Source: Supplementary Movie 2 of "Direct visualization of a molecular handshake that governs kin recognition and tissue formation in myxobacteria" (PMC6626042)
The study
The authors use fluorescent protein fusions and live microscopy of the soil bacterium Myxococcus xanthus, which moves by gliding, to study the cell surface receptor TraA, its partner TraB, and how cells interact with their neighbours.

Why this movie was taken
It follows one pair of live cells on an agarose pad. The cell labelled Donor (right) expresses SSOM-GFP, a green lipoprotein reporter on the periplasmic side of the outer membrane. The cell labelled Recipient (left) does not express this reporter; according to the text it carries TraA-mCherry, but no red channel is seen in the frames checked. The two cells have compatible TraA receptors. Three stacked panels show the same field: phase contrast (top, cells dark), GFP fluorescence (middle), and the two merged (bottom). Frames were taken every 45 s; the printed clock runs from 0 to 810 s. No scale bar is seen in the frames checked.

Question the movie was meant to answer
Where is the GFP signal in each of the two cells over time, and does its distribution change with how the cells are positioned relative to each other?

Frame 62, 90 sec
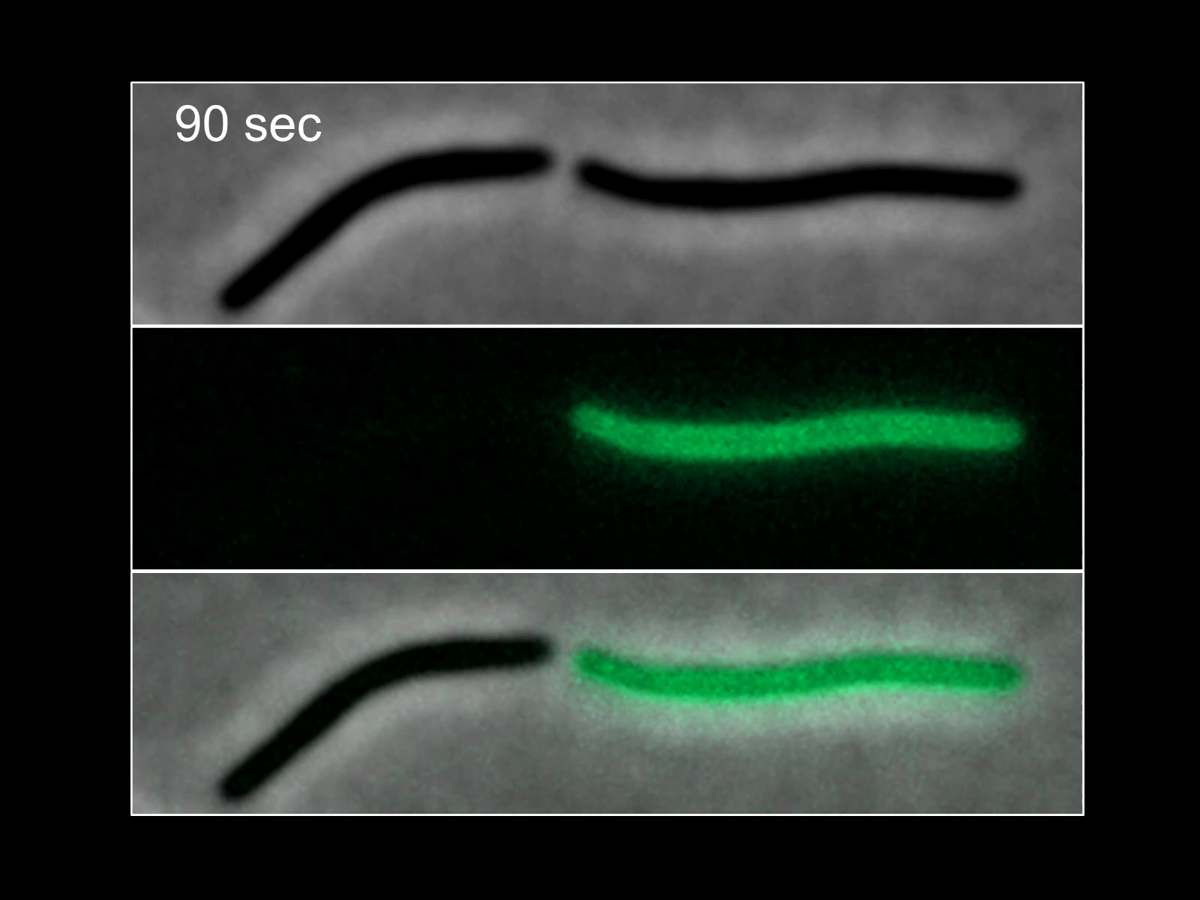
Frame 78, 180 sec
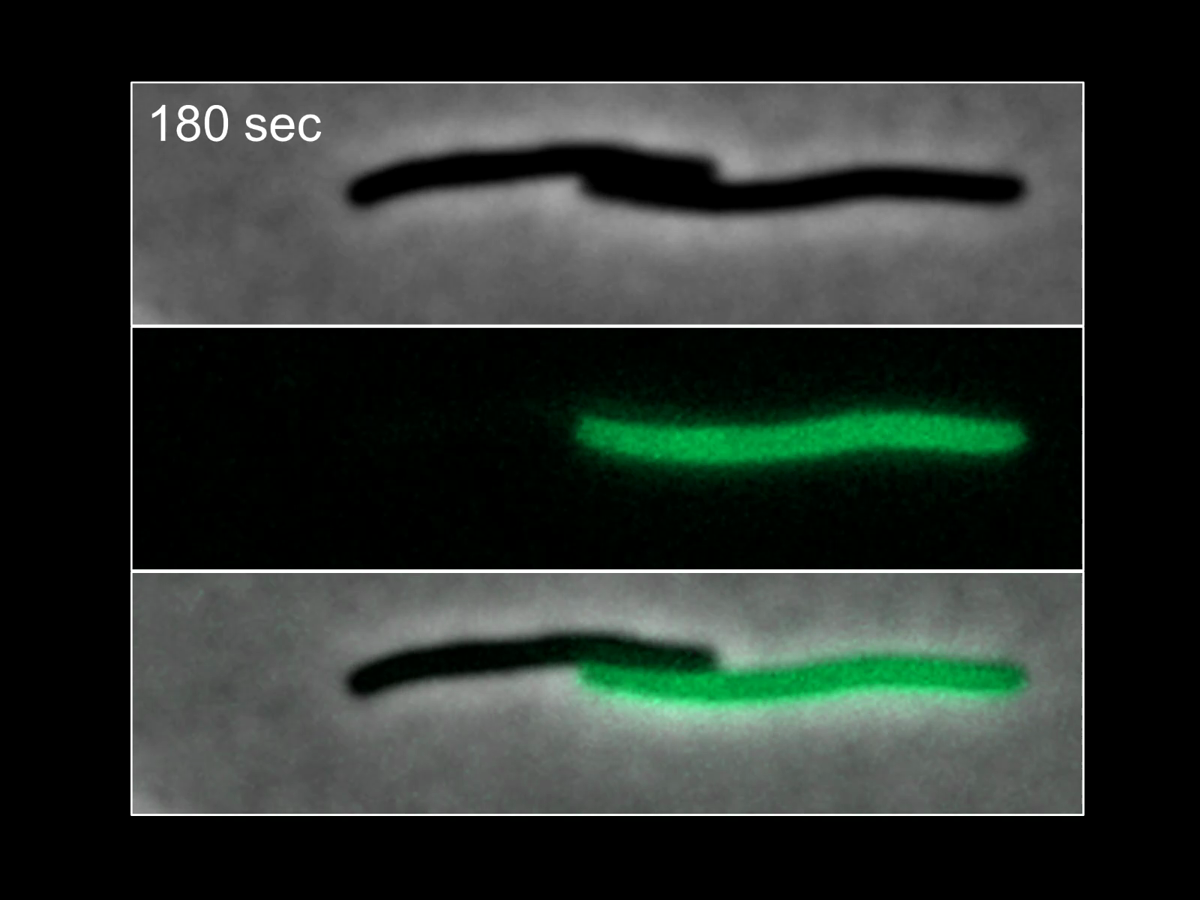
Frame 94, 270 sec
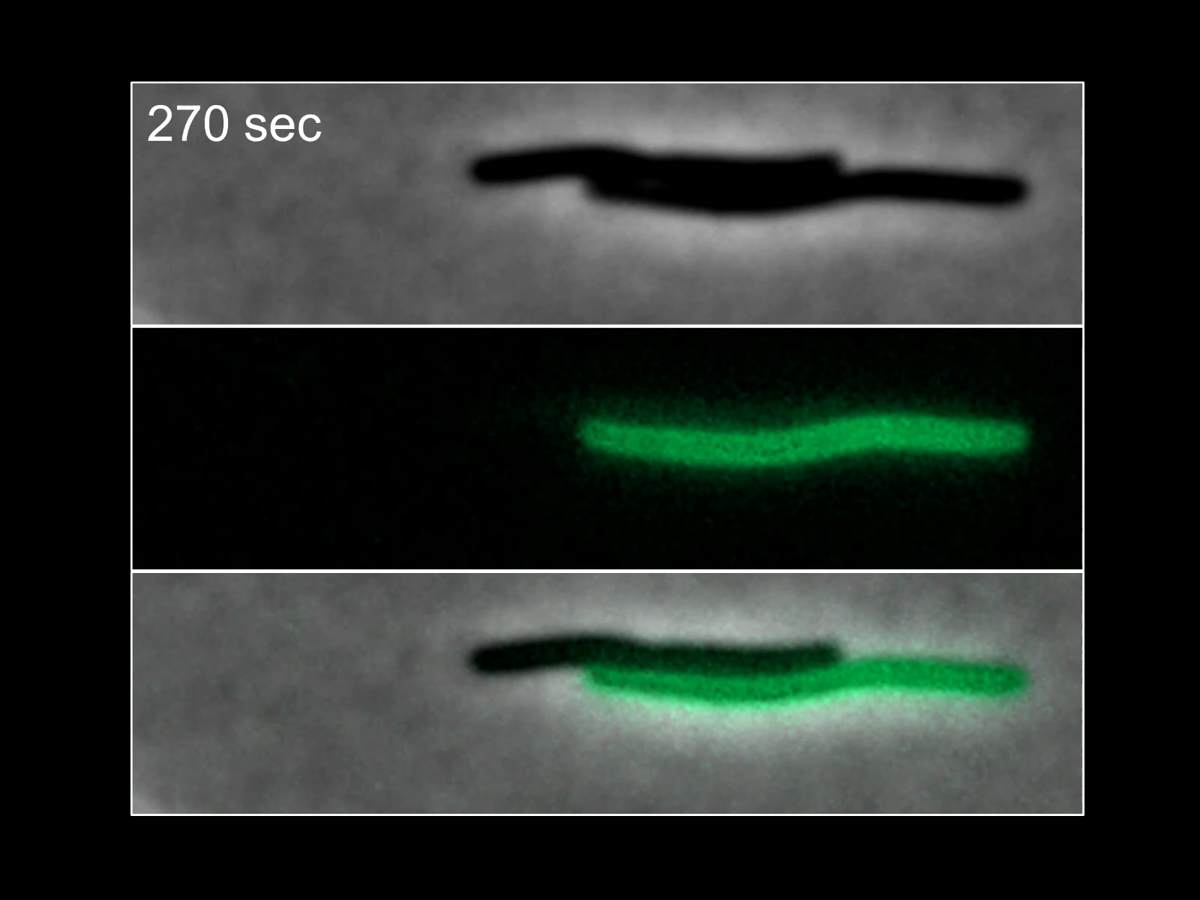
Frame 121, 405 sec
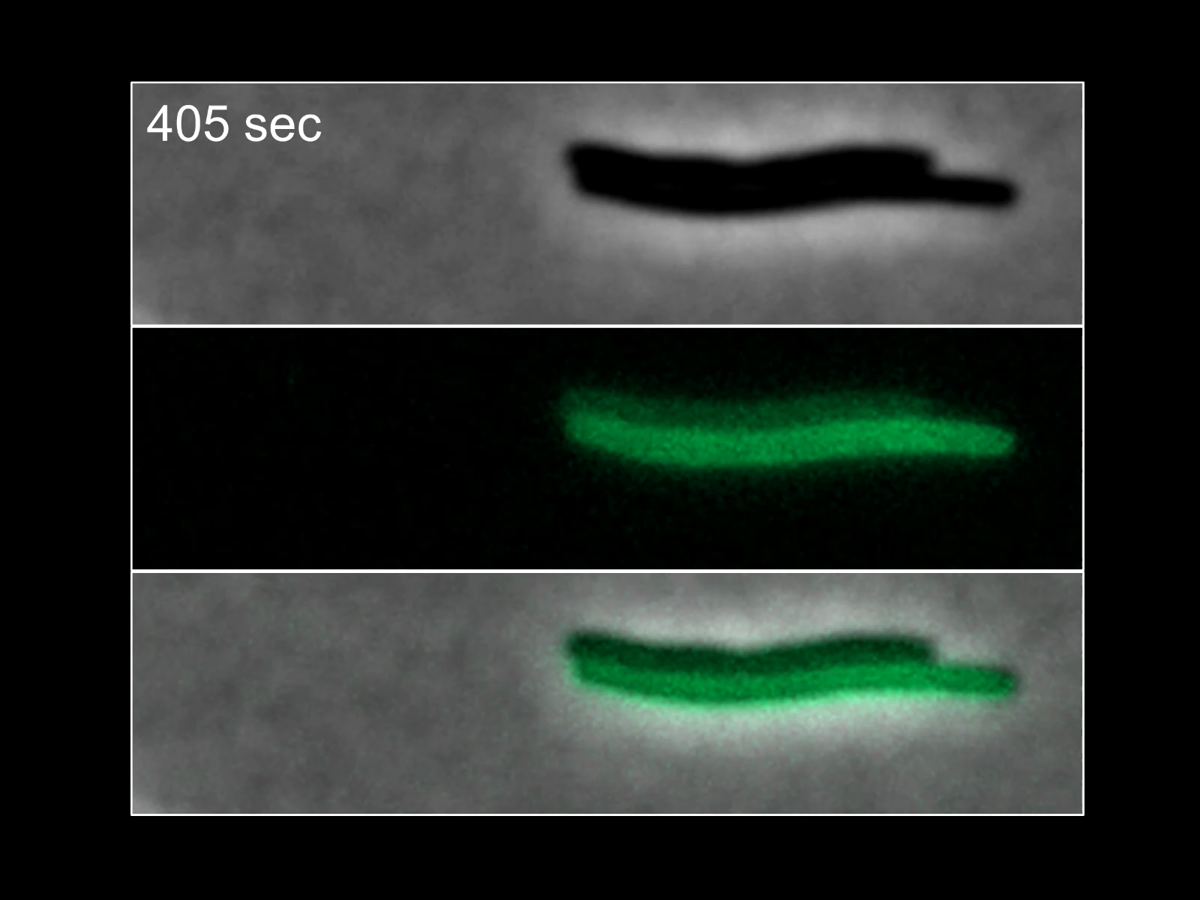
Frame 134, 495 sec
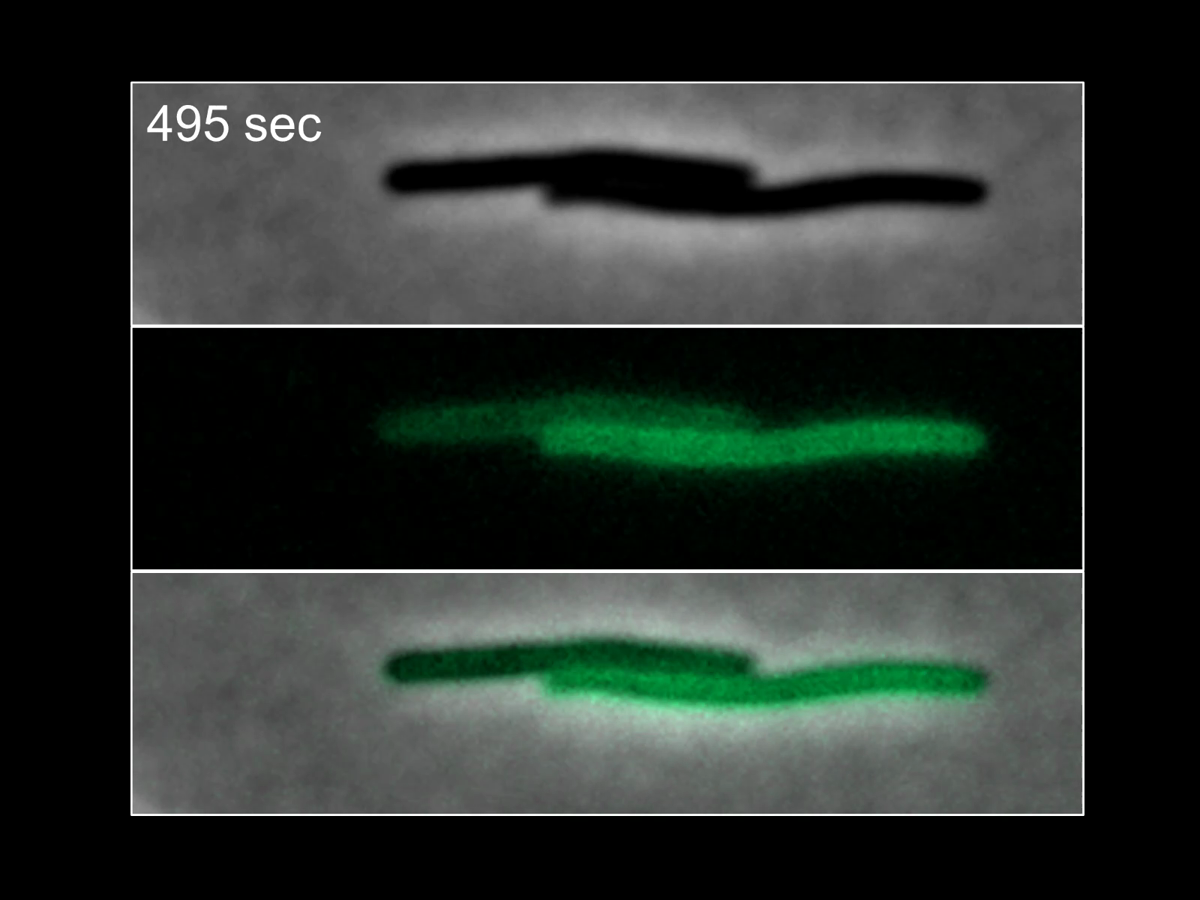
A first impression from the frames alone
Reporter arrives late and then quickly, as if exchange switches on minutes after first touch. Frames: the cells overlap from 135 s. The far end of the recipient's free rear is still at its pre-contact level at 270 s. By 315 s the recipient is above donor glow, with faint signal toward its trailing end, and by 405 s it is labelled throughout. Established: a similar lipoprotein diffuses along this outer membrane fast enough to spread within about a minute, so slow spreading alone explains the delay poorly. Inference: touch and exchange may be separate steps, for example TraA must first gather, or a fusion pore must open or widen. Alternatively, exchange starts only once enough flank is in contact, since overlap passes half the donor at about 270 s. A rate that simply grows with contact length, plus a detection limit, could also give this curve.

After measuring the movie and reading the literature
Membrane protein shows up after touch: already plotted
In one filmed pair of kin bacteria, green membrane protein becomes clearly visible in the receiving cell about two to three minutes after first touch; the source paper already marks and plots this, and the movie cannot tell a delayed switch from a rate that simply grows with contact length.

Myxobacteria of the same kin group dock through the receptor TraA and then share outer-membrane proteins. The first reader saw, in one pair, a green lipoprotein reach the recipient late and then quickly, and suggested that touch and exchange are separate steps.

What the tests said first: whether there is a delay could not be decided. It rests on 1 of 1 pair at 45 s per frame, and the two data sources for that pair disagree. On the movie pixels a minimum-contact threshold fits as well as or better than no delay in 6 of 6 settings, twice over. On the authors' own plotted curve, corrected for glow, no delay beats thresholds of 150 px or more and a 120 s lag in 4 of 4 fits. A fixed 120 s lag was worse in 5 of 6 movie fits in one version and better in 4 of 6 in the other.

What is seen: the cells overlap from 135 s. With the donor's glow subtracted, the recipient's contact flank is at control level at 180 s, marginal at 225 s (4.7 versus 0.5 grey levels), raised at 270 s (12.0 versus 2.9) and clear at 315 s (26.9 versus -0.8); a flank-symmetry check agrees. The free rear stays at its pre-contact level to 225 s, is at most slightly raised at 270 s, and the cell is evenly labelled by 360 s. So the gap is real, but entry begins before 315 s. The displayed background is clipped in this period, which can sharpen the onset.

What is inferred: overlap grows from 65 to 337 px between 135 and 315 s, so a constant rate per contact length bends upward by itself. This is my preferred account at about even odds. Spreading along the cell may add to it: D of 0.010 um2/s for this reporter leaves the rear dark at 270 s in the model, though its local recovery half-time is about 0.4 min in 6 cells, and other papers report faster diffusion.

The source paper already has the observation. Fig 5a shows this pair with TraA-mCherry and marks contact and foci, then cargo detected four panels later, 180 s. Supp Fig 9b plots the curve, Supp Fig 8 the non-exchanging controls, and Supp Fig 10 foci without transfer in nonmotile pairs. A TraB mutant that adheres without exchanging was reported in 2021, and a 2025 preprint models sliding-driven fusion after docking. That docking and exchange are separable is therefore known.

Verdict: a true, already plotted time course. A threshold or lag in time remains an open, untested possibility.

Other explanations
1. Exchange begins or accelerates only once enough flank is engaged (about 28%). For: equal or better in 12 of 12 movie fits in which at least one threshold was tried. Against: 150 px or more is worse than no delay in 4 of 4 fits to the authors' curve; thresholds hand-chosen; one pair.
2. A lag after touch while junctions mature (about 17%). For: Fig 5a marks TraA foci from the first contact panel and cargo four panels later; 120 s lag better in 4 of 6 movie refits. Against: worse in 5 of 6 in a check and in 4 of 4 on the authors' curve. Gathering of TraA alone is unlikely to be the lag, since foci form within 30 s (text).
3. Display artefact, no real transfer (under 5%). Against: label stays in the separated recipient at 810 s (raw tip 42.5 vs background 1.3); the authors' 2 of 2 non-exchanging controls do not gain it. Clipping may still sharpen the apparent onset.

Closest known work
PMC6626042 (source, opened): same pair, gap marked and curve plotted. Left as new: only an untested kinetic question (lag or threshold versus contact length).
PMC3721248 (eLife 2013, passages opened): single-pair transfer of OM-sfGFP; signal first at the contact zone, then diffuses through the cell; about a third of donor fluorescence in 12 min; not all contacts lead to transfer; D 2.3 um2/s. Differs: no lag versus contact length in the passages read.
PMC12045341 (bioRxiv 2025, passages opened): D 0.19 um2/s, 0.21 for particles crossing between cells; bulge-and-slide model in which movement after TraA binding drives fusion. Same idea of docking then fusion; no pair-level lag in the passages read.
PMC8651087 (mSystems 2021, passages opened): TraB without its OmpA domain gives working adhesins but no exchange; docking and exchange separable genetically. No transfer timing in the passages read.

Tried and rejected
First glow script crashed and was rewritten. First diffusion model returned nothing and was replaced by a coarser implicit version, then refitted with control subtraction, several thresholds and the authors' curve; my earlier claim that a fixed lag usually fits worse did not survive the refit and is withdrawn. Template scaling is unreliable at 90 s (offset 9.5, residual -6.8) and 810 s, so those points were not used for onset. The donor's left end bends on contact and leaves dark residue. Movie 1 viewed: foci appear where two TraA-mCherry cells touch, no cargo to measure. Source Data file not available; Supp Figs 8c and 9b read by eye.

